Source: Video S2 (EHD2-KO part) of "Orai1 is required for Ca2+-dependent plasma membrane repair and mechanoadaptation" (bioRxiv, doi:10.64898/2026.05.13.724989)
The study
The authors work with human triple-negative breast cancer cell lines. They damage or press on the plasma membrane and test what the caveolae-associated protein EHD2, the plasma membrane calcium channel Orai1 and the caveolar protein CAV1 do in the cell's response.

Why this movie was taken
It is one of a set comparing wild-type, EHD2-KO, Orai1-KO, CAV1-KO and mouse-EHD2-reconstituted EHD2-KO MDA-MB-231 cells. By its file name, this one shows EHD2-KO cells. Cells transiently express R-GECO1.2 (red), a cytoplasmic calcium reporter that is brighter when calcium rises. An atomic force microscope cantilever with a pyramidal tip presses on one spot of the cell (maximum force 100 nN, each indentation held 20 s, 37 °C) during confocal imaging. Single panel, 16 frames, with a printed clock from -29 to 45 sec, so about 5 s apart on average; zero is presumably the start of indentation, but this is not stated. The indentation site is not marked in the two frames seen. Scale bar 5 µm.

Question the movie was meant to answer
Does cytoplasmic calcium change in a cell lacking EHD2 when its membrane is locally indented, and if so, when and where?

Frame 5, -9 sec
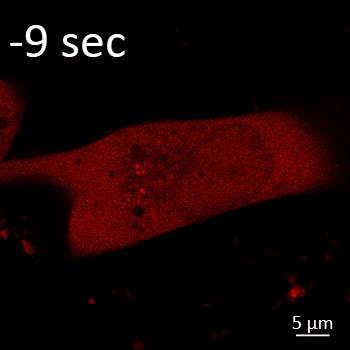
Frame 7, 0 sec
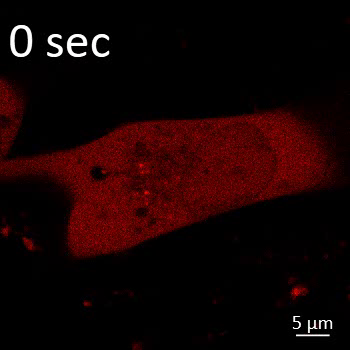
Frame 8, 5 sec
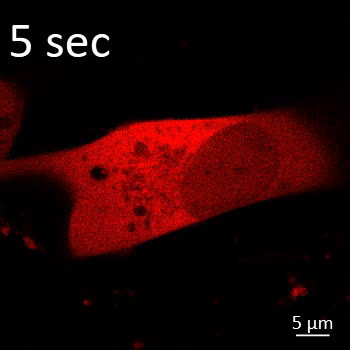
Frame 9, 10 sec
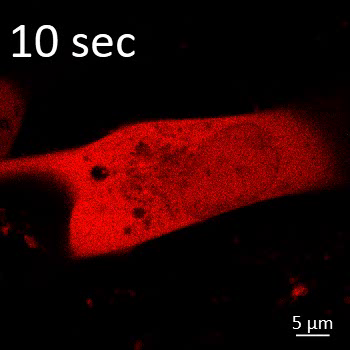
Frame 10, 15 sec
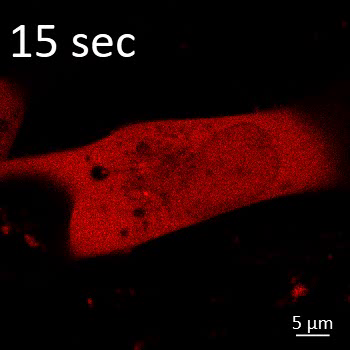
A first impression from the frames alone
The first visible calcium maximum is beside the nucleus, 10-12 µm from the tip, and calcium then levels toward the tip, lobe and process. Seen: at 0 sec the tip gap is present but R-GECO1.2 is near rest. At 5 sec the perinuclear flank is brightest (nearly three times rest in the notes), the tip rim is lower (about 1.6-1.8) and the process is still at rest. By 10 sec the rim, lobe and process base have risen while the flank has lost its lead. Known: a tear or local channel entry at the tip should be highest at the tip while it lasts, and force at the surface can release ER calcium in mesenchymal stem cells. Inference: in this EHD2-lacking cell the visible rise may be amplified or started by perinuclear ER, through force on the cytoskeleton or a small undetected entry. A wave that left the tip between frames, different organelle density, or reporter saturation could also place the maximum there. Line scanning takes time, but the process and nucleus stay dim on scan rows that also cross bright cytoplasm, so scan timing alone does not explain the pattern.

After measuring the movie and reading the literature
Poked cell's calcium peaks beside the nucleus first
In one cancer cell labelled as lacking EHD2 and pressed once with a fine tip, the first frame with a clear calcium rise showed the highest level beside the nucleus, about 10-13 µm from the tip, and five seconds later calcium had largely evened out; where the rise began is not known.

What cannot be tested comes first: one EHD2-KO cell, one indentation, one 5 s gap, and no calcium-free, store-depletion or ER-reporter AFM control found. The source and starting point of the signal are therefore unknown.

What is seen is clear. The tip arrives by frame 7 and stays about 20 s. At 0 s the cell is near rest. At 5 s the upper cytoplasm beside the nucleus is 2.8-2.95 times rest, mid-cell 2.4, tip rim 1.58, lobe 1.34 and process 1.12. At 10 s the upper flank has fallen to 2.3 while rim, lobe and process have risen to 2.0-2.1. The peak lies 10-13 µm from the tip, and calcium falls across the tip from its nuclear to its outer side. The first reader's observation holds, with one correction: the lower flank reaches only 1.8, so it is not an even perinuclear ring.

Scan order, saturation, low baseline and tip dimming do not explain it. In a crude diffusion model on the cell outline, calcium from near the tip never made the flank exceed the rim (0.95 at most, against about 2.6). Unequal clearance or regenerative release would escape that model.

None of 3 mappable movies repeats the strong pattern, but they are a weak contrast. Their maps are high at the tip end of the cell, yet their brightest pixels also lie 4.4-10.3 µm from the tip, at 1.16-1.35 times the rim against 1.94 here, and CAV1-KO rises again at distance. Tip position and sampling differ, so nothing can be said about EHD2.

The best account is store release, probably perinuclear ER, amplifying or carrying a small trigger (about 55%). Entry over thin cytoplasm beside the nucleus is the main rival (about 22%); the slow process and lobe speak against it, while the paper's Orai1 and STIM data speak for entry.

The preprint says entry starts near the indentation, plots whole-cell peaks and argues against a store-release component in knockouts. It does not show this map. Mechanical store release is known: in HUVECs thapsigargin makes responses local (PMC3203865), and in MSCs force releases ER calcium after about 100 s (PMC4337650). Shao 2015 on AFM-probe stimulation, cited in a check, remains unopened. What is new is only where the first imaged maximum lies in one cell. Imaging at 20-100 Hz, with and without external calcium and stores, at matched tip-nucleus distance, would decide.

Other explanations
1. Entry through membrane over the flank or the whole surface, thin wedges beside the nucleus filling fastest (about 22%). For: both wedges bright; Video S3 sensor brightens all round the membrane. Against: the narrow process and the lobe are only 1.1-1.3 at 5 s; mid-cell is 2.4.
2. Tip entry that ended before frame 8, with faster clearance at the tip than at the flank (about 12%). For: the 5 s gap; off-tip brightest pixels in other cells. Against: rim still rising from 5 to 10 s; needs unequal clearance.
3. Pyramid flank or cantilever also touching the tall nuclear region (about 5%). Against: one small gap in this plane. No z-stack or brightfield to test it.
4. Artefact: scan order, saturation, low baseline, focus, tip dimming (about 5%). Against: checks.
ER-started and tip-started-then-ER-amplified cannot be told apart at 5 s.

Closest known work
Nearest opened: PMC3203865. Local gel vibration on HUVECs gives whole-cell calcium; thapsigargin or a PLC inhibitor leaves mainly responses near the stimulus. Same: local force spread by store release. Differs: endothelial cells, no contact with the membrane, and no first maximum beside the nucleus in the passages read.
PMC4337650 (opened): laser-tweezer force releases ER calcium in human MSCs. Differs: about 100 s delay against under 5 s here; cell-body averages.
PMC12675006 (opened): MDA-MB-231 in narrow channels, Piezo1 influx, nuclear membrane unfolding. Differs: sustained confinement.
PMC12868199 (opened) cites Shao 2015 (PMC4443368, not opened) for AFM-probe stimulation, calcium and a perinuclear actin rim; possibly closer.
PMC9988264 (abstract only): EHD2 and store-operated entry.
What is left as new: the place of the first imaged maximum in one AFM-indented EHD2-KO cell, not the mechanism.

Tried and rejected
Rejected as sole cause: scan order, saturation and low-baseline inflation, tip dimming (rim about 2.0 at 10 s with the tip in place), simple passive diffusion (crude model). Not usable: early flank rise in frame 7. Not testable: genotype effect, ER source, origin within the 5 s gap. Dropped from my first version: that the comparison cells simply peak at the tip; their brightest pixels are 4.4-10.3 µm away and CAV1-KO rises again at distance.

